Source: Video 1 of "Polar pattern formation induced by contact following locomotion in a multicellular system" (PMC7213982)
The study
The authors use KI cells, a mutant strain of the social amoeba Dictyostelium discoideum that lacks all chemotactic activity, and ask how contacts between individual cells relate to the behaviour of the whole population. They combine plate scanning, microscopy, cell tracking and simulation.

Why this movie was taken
It is the whole-plate, low-magnification view of the KI population. Cells grown on Klebsiella bacteria were washed and spread (methods: 5.0 × 10^5 cells/cm²) on a 9 cm non-nutrient agar plate to starve them. After the buffer dried, the plate was scanned with a film scanner every 15 min for 28.5 h. There is no fluorescent marker; single panel, greyscale. In the scanner images brightness is inversely correlated with cell density; the paper inverted images for one figure and does not say whether this movie was inverted. Scale bar 1 cm. The paper does not identify the pen-like marks at the rim and centre.

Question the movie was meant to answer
How is cell density distributed across the plate during starvation, and does that distribution change over time?

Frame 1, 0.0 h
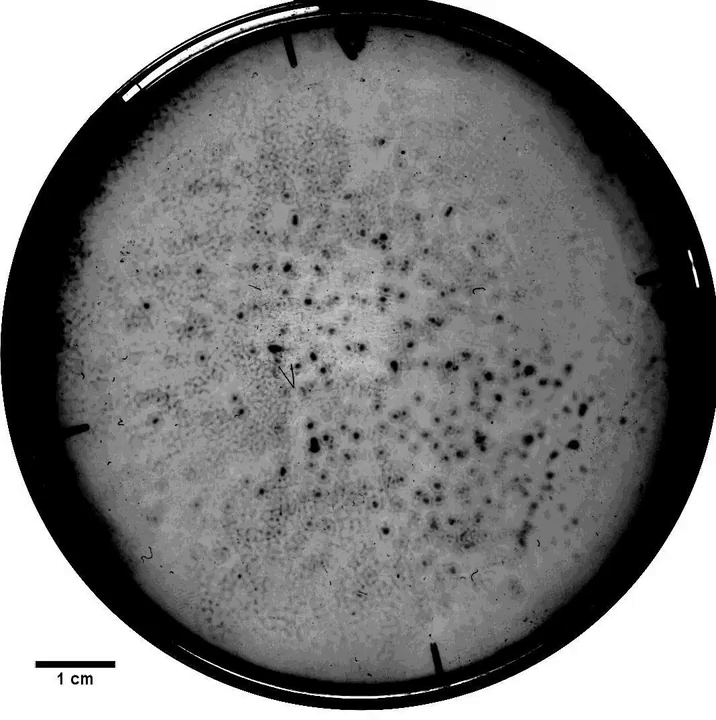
Starving KI amoebae lie on non-nutrient agar, at a plating density that would cover very roughly half the surface if spread evenly, so neighbours should collide often. In wild-type Dictyostelium, starvation switches on development: cells relay cAMP pulses, chemotax up the gradients and stream into mounds. KI cells lack chemotactic activity but, in other work, still crawl and touch. That removes long-range guidance and lets the experiment ask whether cell-to-cell contacts alone can organise a population over centimetres. Each cell is about 10 µm, far below what this scan resolves, so the movie reports local density, not individuals.

At the start, the population is uneven but shows no clear large-scale order. If the scan is not inverted, darker means denser: compact patches up to about a millimetre or two across, many with a diffuse halo, are scattered through the middle and toward one flank, while other areas carry only a fine mottle or look nearly smooth. These patches are probably clumps left by spreading and drying, perhaps with leftover bacteria, rather than aggregates built by development, since starvation has only just begun. I see no streams or coherent bands. One frame cannot show movement, so this is the baseline for any later redistribution.

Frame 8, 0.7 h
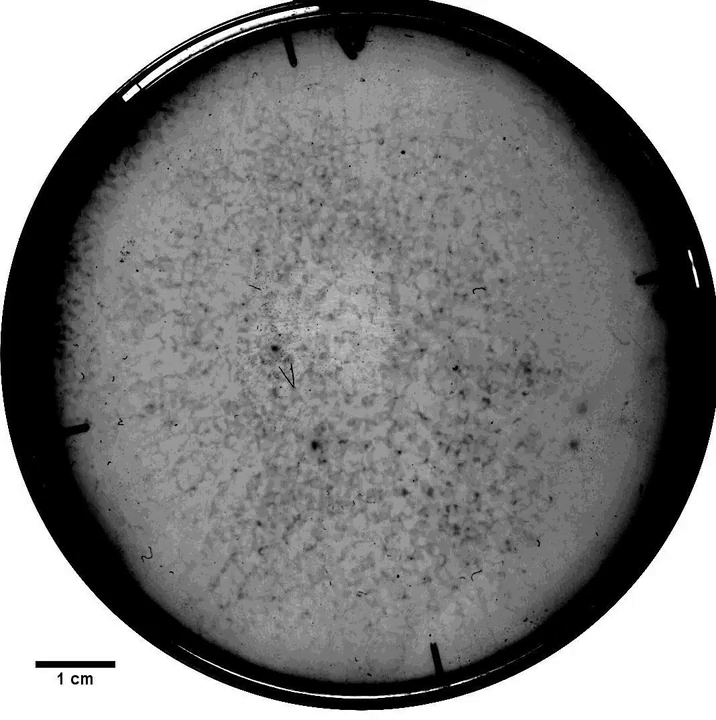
The starving amoebae are dispersing from their clumps and reorganising into a loose, mostly millimetre-scale network. Most compact patches lose contrast within the first scan interval, and by now only a few of the largest survive, smaller and fading. This supports the earlier reading that they were plating clumps rather than developmental aggregates, which should grow, not dissolve. Cells crawling at roughly 10 µm/min, typical of Dictyostelium in other work, could cover a few hundred micrometres in this time, enough to empty a small clump without chemotaxis. Loss of residual buffer or bacteria could also contribute to the fading.

The cells have not simply spread evenly: short strands and arcs now border paler gaps, across much of the plate. Probably groups moving out of neighbouring clumps collide, and contacts hold some cells together, though random crowding could look similar. The strands share no obvious direction, so I see no centimetre-scale order yet.

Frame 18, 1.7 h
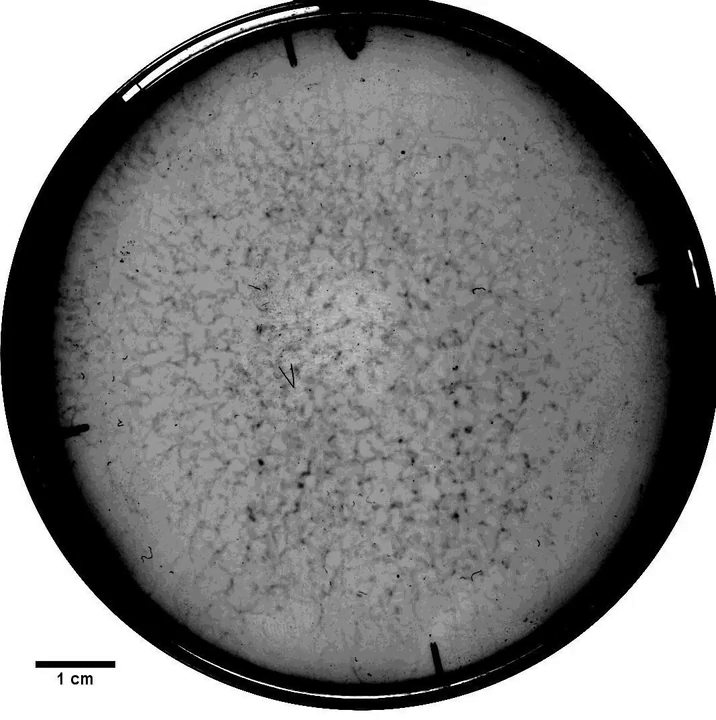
The starving amoebae are condensing into strands and small knots, and these strands are already travelling. The last large plating clumps dissolve early in this interval, gaps clear, and by 1.7 h compact dense nodes, up to about a millimetre across, stand out, many where no clump was before. Between scans most of the mesh shifts by roughly 0.4 mm, or about 28 µm/min. Directions are mixed through the middle but mainly outward in the sparser outer zone. The strands are therefore probably groups of cells moving together rather than static bridges; in other work KI cells form travelling bands that move at about 20 µm/min (PMC3725511).

Dispersal alone should have flattened the density, so contacts probably hold cells together and align them, though slowing in crowds could help. The early adhesion protein DdCAD-1 is an unlikely glue, because KI bands also form with calcium chelated (PMC3725511). No plate-scale direction is visible in the middle.

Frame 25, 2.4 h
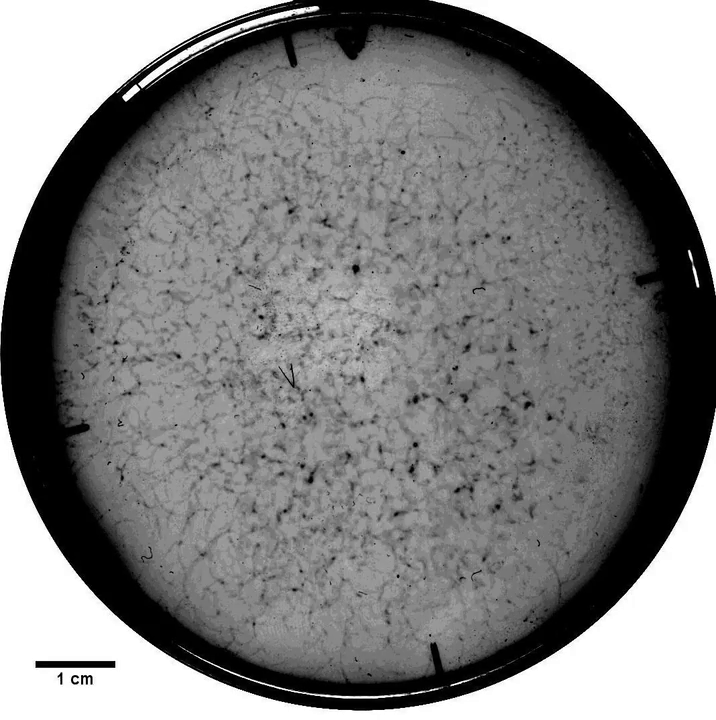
The amoebae are pulling into tighter moving groups, so the network has thinner strands, cleaner gaps and denser knots. Fine strands and arcs now run through sparse zones near the rim that looked almost smooth at 1.7 h. There the pattern moves mostly outward, at about 29 µm/min, so these cells are probably arriving from the denser interior as well as joining up locally. Through the middle, strands travel in all directions and cross.

Knots behave differently from strands. Many fade or shift between scans, but about half stay within 0.2 mm, and one above the plate centre starts as a faint spot, darkens in place and is the most compact mass here by 2.4 h, briefly with a tail of cells attached. A moving strand could bring cells from more than a millimetre away in this time. Knots may mark places where oppositely moving groups meet: in other work, KI bands colliding head-on coalesce into circling clusters (PMC3725511). Slowing in crowds is not excluded.

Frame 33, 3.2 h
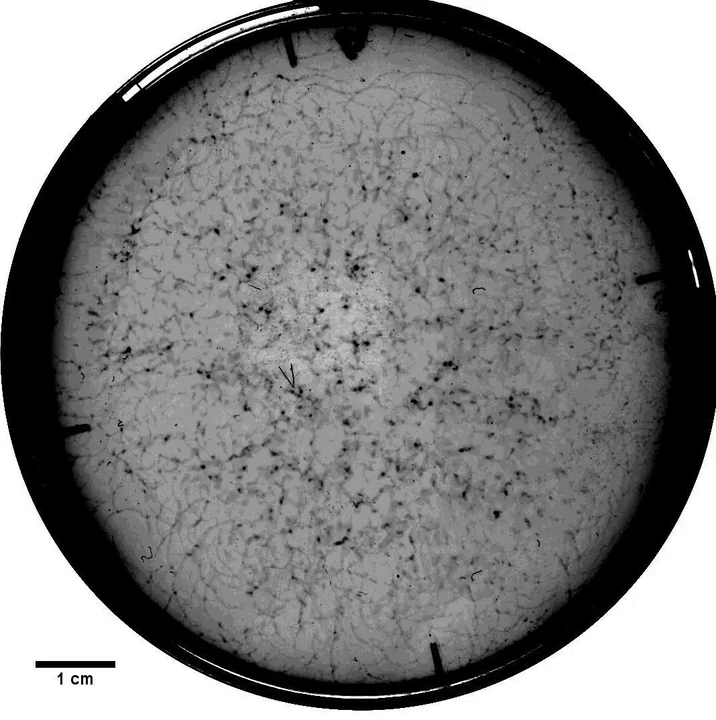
The amoebae keep condensing into small groups while bands of cells sweep past them. More dense knots appear across the middle and along both flanks, including areas that had only fine mesh at 2.4 h. They are still not stable mounds: the compact mass above the centre enlarges slightly by 2.7 h, turns irregular, then breaks into a cluster of smaller spots by 3.2 h. A few other knots stay in place throughout, so cells probably join and leave at rates that differ between groups.

Near the rim, cells form longer, smoother lines, with overlapping arcs reaching roughly a centimetre. These are travelling bands. Most move outward across their long axis, by about 0.4 mm per scan, while one just inside the rim above the centre sets off inward. Bands cross and keep going, so cells inside them probably follow their neighbours rather than any fixed guide on the agar. About three quarters of the outer zone now moves outward, but the middle is still mixed.

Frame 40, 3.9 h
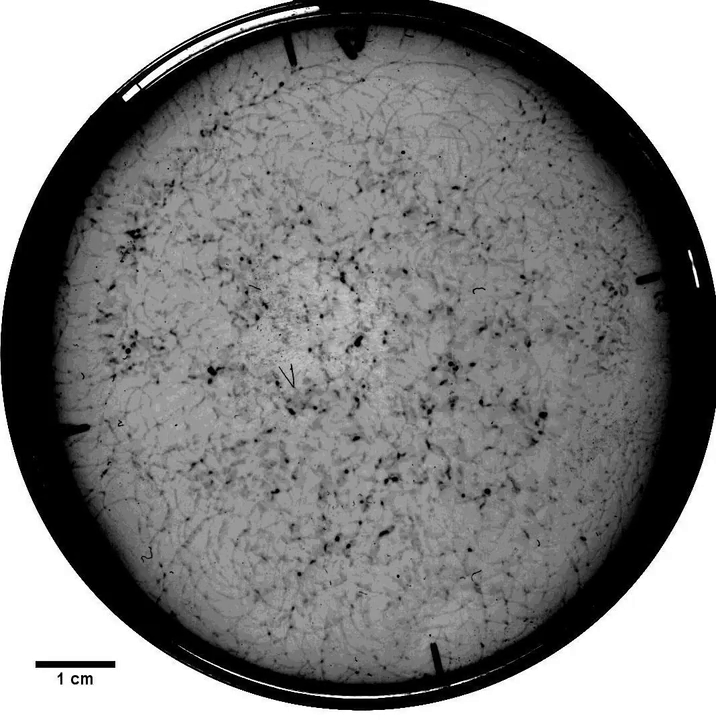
The amoebae are building larger groups at new sites in the interior while bands keep crossing around them. The spots left by the earlier mass stay scattered as small knots. About 9 mm away, beside the plate centre, another group of spots condenses into one mass by 3.5 h, which is large and irregular at 3.7 h and more compact, just over a millimetre long, at 3.9 h. Elsewhere, loose spots first join into a short strand, then draw into a knot. Gathering sites therefore shift as cells arrive, probably where moving groups meet and cohere. Many smaller knots still turn over, and parts of the mesh break into short pieces.

Toward the rim, cells form more smooth arcs, several nested with similar curvature. Each set advances together, mostly outward, at about 28 µm/min. Shared speed and shape suggest that cells align by following neighbours on contact; a fixed drying pattern could not travel. Neighbouring sets curve differently and cross, so order remains regional in the interior.

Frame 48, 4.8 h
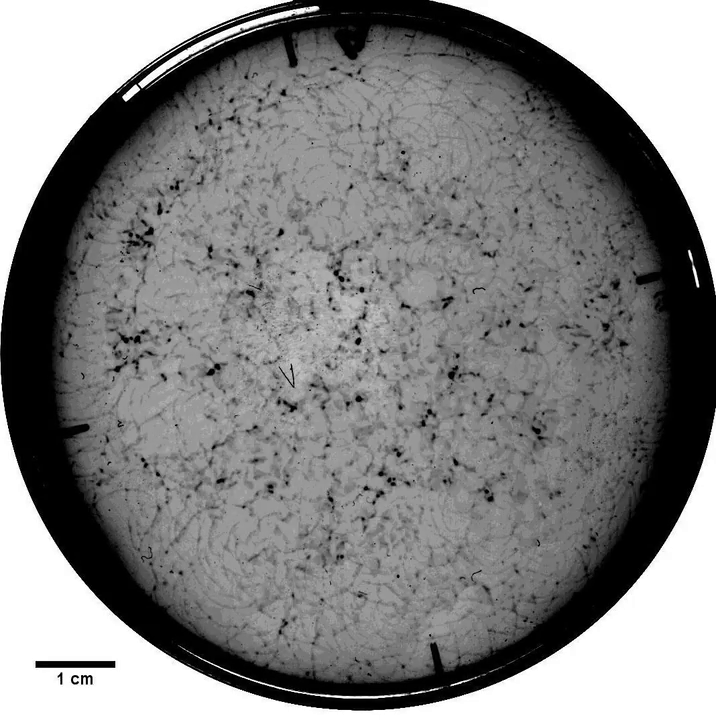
The amoebae are opening cell-poor patches between persistent groups as bands carry cells away. Several rounded, pale patches, some about half a centimetre across, become clearer in the interior by 4.4-4.8 h, including one just off-centre that had carried mesh. Dense knots become more prominent along both flanks. Nested arcs now also show in parts of the interior.

The arcs keep moving across their long axis at about 27 µm/min, and in the outer zone roughly four fifths of the pattern moves outward. Cells leaving the patches probably travel in these bands toward the flanks, since fewer bands come back from the rim.

Knots, in contrast, largely hold position. The central mass shrinks to a smaller, rounder knot by 4.2 h and stays in place, a nearby elongated mass separates into smaller knots by 4.8 h, and a pair toward one flank persists throughout. Groups are probably limited in size by loss or splitting, though a tighter, thicker clump could also look smaller.

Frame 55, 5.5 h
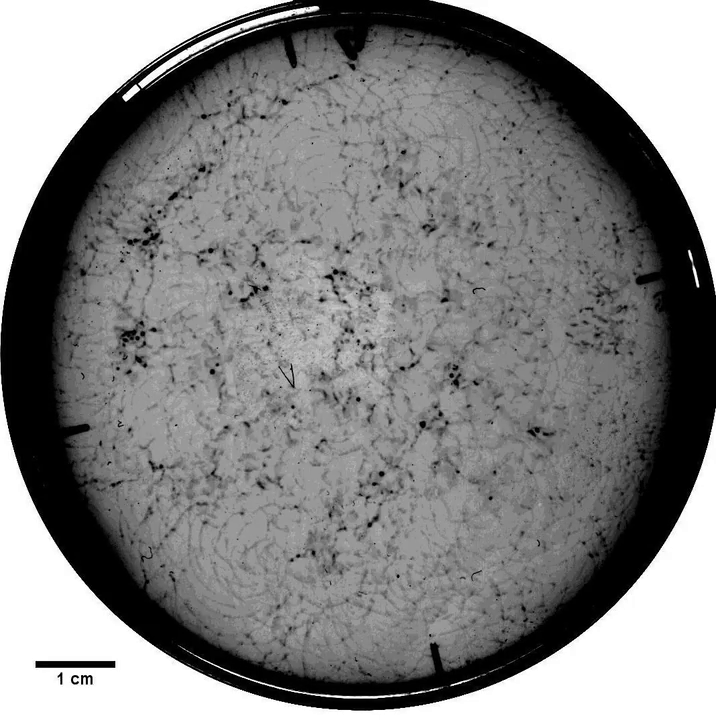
The amoebae are redistributing between groups: some knots lose cells and shrink to small round cores while others gain. The central mass gives way to several smaller spots by 5.5 h, and the long-lived pair toward one flank shrinks in place. Meanwhile, neighbouring knots above the centre draw together into one compact mass. Loosely attached cells probably leave from the edges, though tighter packing could also make a knot look smaller.

On the flank that is becoming densest, scattered knots and strands line up over about a centimetre, beside clearer ground, and the line hardly shifts between scans. It may be a place where bands from the interior keep meeting others coming from the rim. On the opposite flank, the cells form many short, separate streaks.

Thin arcs continue to travel at about 27 µm/min, outward in most of the outer zone and now in about half of the interior. Moving bands and stationary knots therefore coexist, probably exchanging cells.

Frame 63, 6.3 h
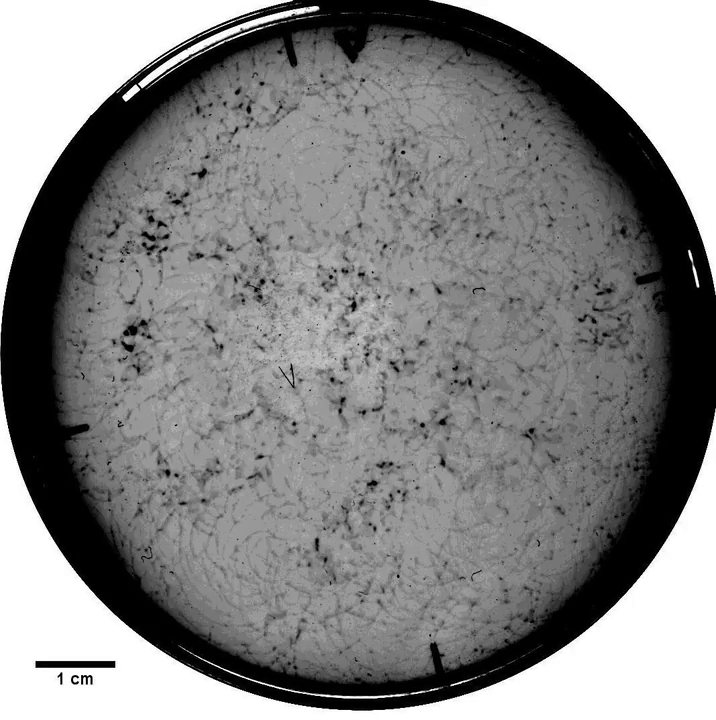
The amoebae are still cycling between compact knots and loose strands, and even rounded knots prove temporary. The pair toward the densest flank falls to one fading dot by 5.8 h and is gone by 6.3 h; a strand later lies nearby. The mass above the centre that had gathered by 5.5 h separates again into several small knots. Shrinkage can therefore go on to complete dispersal, probably because cells crawl out or are carried off by passing bands faster than others arrive.

Elsewhere, gathering wins. On the densest flank, a cluster of small round knots links up by 5.8 h, then condenses into a few larger lumps by 6.3 h. Its neighbours lie within a millimetre or so, so local contact could suffice, without attraction from a distance.

On the opposite flank, short streaks join into longer, curved strands, while the lined-up knots loosen into clusters. Around these knots, nested arcs travel on at about 26 µm/min, mostly outward, and sets moving different ways still cross in the interior.

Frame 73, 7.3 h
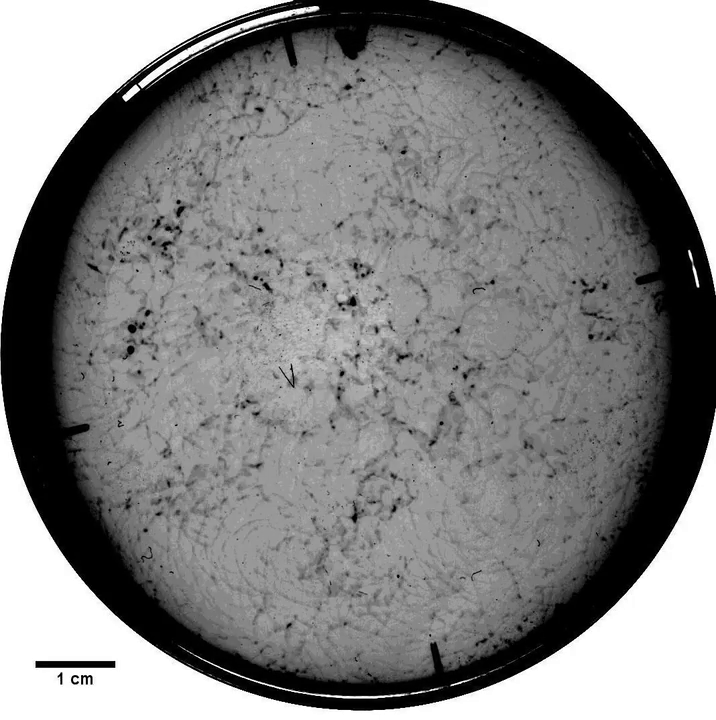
The amoebae are opening wider cell-poor patches as bands sweep across them, while a few sites hold cells against the general turnover. On the flank opposite the densest one, a rounded patch nearly a centimetre across becomes clearer. Thin arcs cross and edge it, moving outward at about 26 µm/min, so the cells there are probably passing through in bands rather than settling. Above the centre, the long band that set off from the rim lies at the upper border of another clear patch and advances the opposite way, inward, by about 1.5 mm.

Near the centre, a mass enlarges by 6.5 h and stays in place through 7.3 h. On the densest flank, an irregular lump resolves into two compact round knots, consistent with cohesive cells rounding up as looser ones leave. Elsewhere, a cluster farther from the centre loses most of its knots and becomes a loose, ring-like mesh.

Below the centre, short pieces link by 6.8 h into a strand just over a centimetre long, which fragments by 7.3 h, so long lines can still be brief where groups cross.

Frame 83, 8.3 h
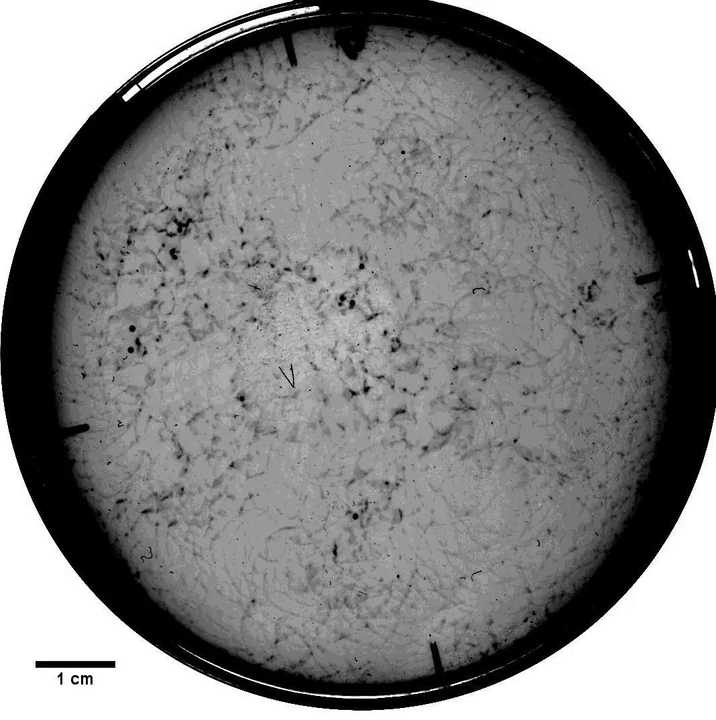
The amoebae are repeating a local cycle: strands contract into lumps, lumps round up, and the rounded groups then shrink. Below the centre, an elongated lump becomes a compact round knot by 8.0 h and is smaller by 8.3 h, while the mesh around it breaks up. Beside the centre, loose spots draw into an angular knot by 7.8 h, which also ends smaller and rounder. Cohesive cells probably minimise their exposed edge while weakly held cells crawl away, although thickening could also reduce a group's outline.

The central mass separates into several small round knots. The pair on the densest flank stays in place but shrinks. Nearby on that flank, and on the opposite one, scattered knots instead gather into tight clusters.

Across a cell-poor patch above the centre, a smooth band about a centimetre long keeps its shape while moving inward by about 1.4 mm. Bands coming the other way pass through it. A line that survives both travel and collision is probably rebuilt continuously, with cells joining at the front and others dropping behind, as seen in KI bands in other work (PMC3725511).

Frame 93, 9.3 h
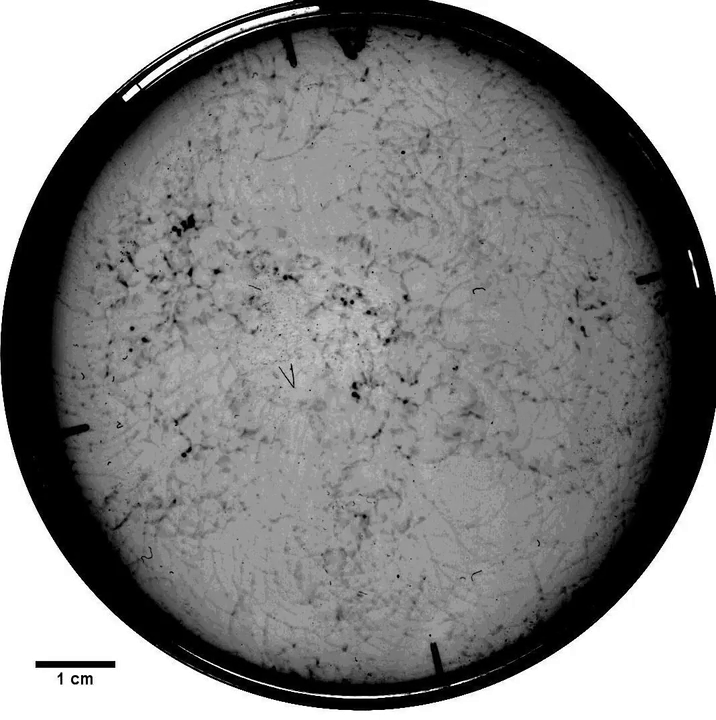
The amoebae are building and losing groups side by side, and this interval shows both halves of the cycle. On the densest flank, the tight cluster fuses by 8.8 h into one irregular mass about a millimetre and a half across, which is becoming lobed again by 9.3 h. Just below the centre, a strand's cells draw into a round knot with a tail by 8.8 h, which then splits in two.

Rounded knots mostly waste away. The long-lived pair on the densest flank shrinks scan by scan to small dots, and an isolated knot farther below the centre is gone by 9.0 h, leaving only faint smears nearby. This gradual loss fits cells peeling off the edge better than sudden break-up. Isolated knots probably die because few cells arrive to replace those leaving, while the fused mass sits where bands from the rim and from the interior both arrive.

The smooth band above the centre sharpens into a curve and moves inward by another millimetre and a half, against the outward flow that now fills most of the outer zone.

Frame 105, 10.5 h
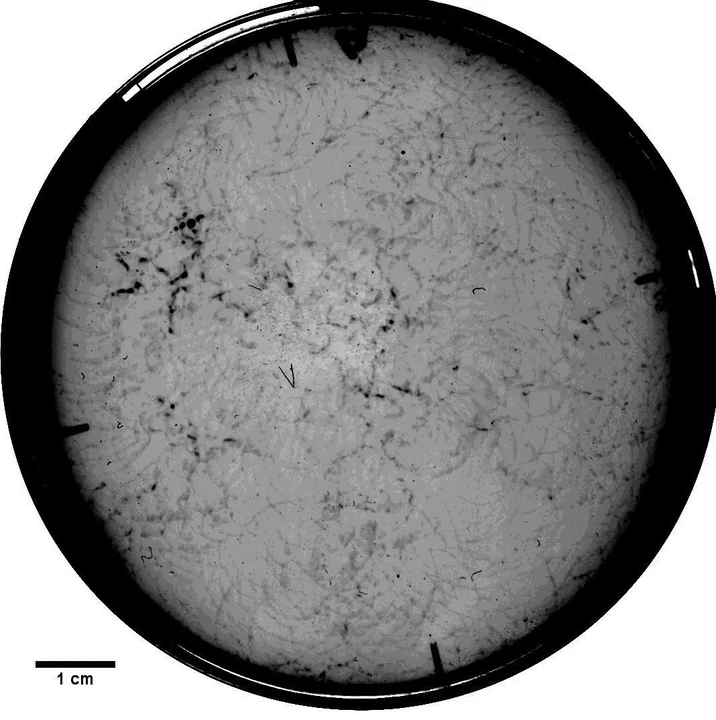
The amoebae are shifting from scattered knots to linked strands, most strongly on the densest flank. Knots there line up by 9.9 h, join by 10.1 h, then thicken into dark, branching strands, the longest about a centimetre, as the ground around them clears. These strands stay near one place while thin bands converge on them from the rim side and from the interior, so they probably grow where opposing streams of cells collide and are held by contact, without a distant attractant. The neighbouring mass separates into round knots but stays in place.

Isolated groups again lose. The long-lived pair on that flank is gone by 10.1 h, and most round knots near the centre give way to short, curved strands. Below the centre, knots dissolve by 10.3 h and a strand lies there at 10.5 h, perhaps made from their cells.

Across the sparser ground, nested arcs become more extensive, with fairly evenly spaced rows near the rim beside the densest flank. The arcs advance at about 26 µm/min. Outward movement now prevails in most of the interior too, so a plate-wide pattern is emerging, with the densest flank as the main exception.

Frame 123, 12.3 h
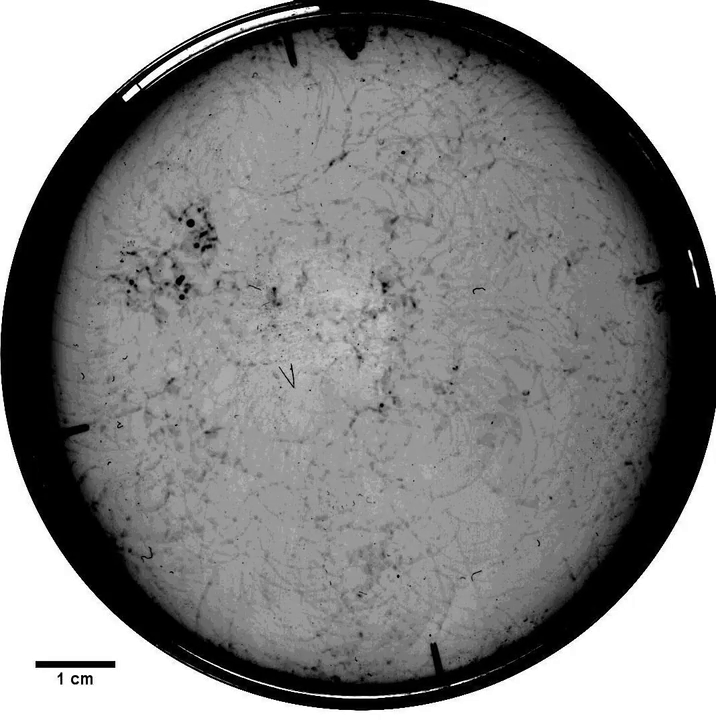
The strands on the densest flank prove transient: their cells pull apart into knots, again completing the local cycle. The branches fragment by 11.1-11.4 h, and by 12.3 h two clusters of compact, mostly round knots remain among finer mesh. Cohesion within each knot probably draws cells out of the thin bridges until they break, though cells leaving the bridges would look similar. One round knot about a millimetre across stays in place throughout, so a local supply from arriving bands may still sustain individual groups.

Nearer the centre, the strand below it breaks up by 11.4 h, and a round knot with a short tail stands near there at 12.0 h. Two new elongated groups appear beside the centre around 11.7 h, darken by 12.0 h, then weaken.

Away from these clusters, the population is mostly in motion. The long diagonal band above the centre sharpens and has moved inward by a further 2.5 mm, while outward bands cross it. Over the rest of the plate, about four fifths of the pattern now travels outward at about 27 µm/min, so a common direction away from the middle outlasts any single knot.

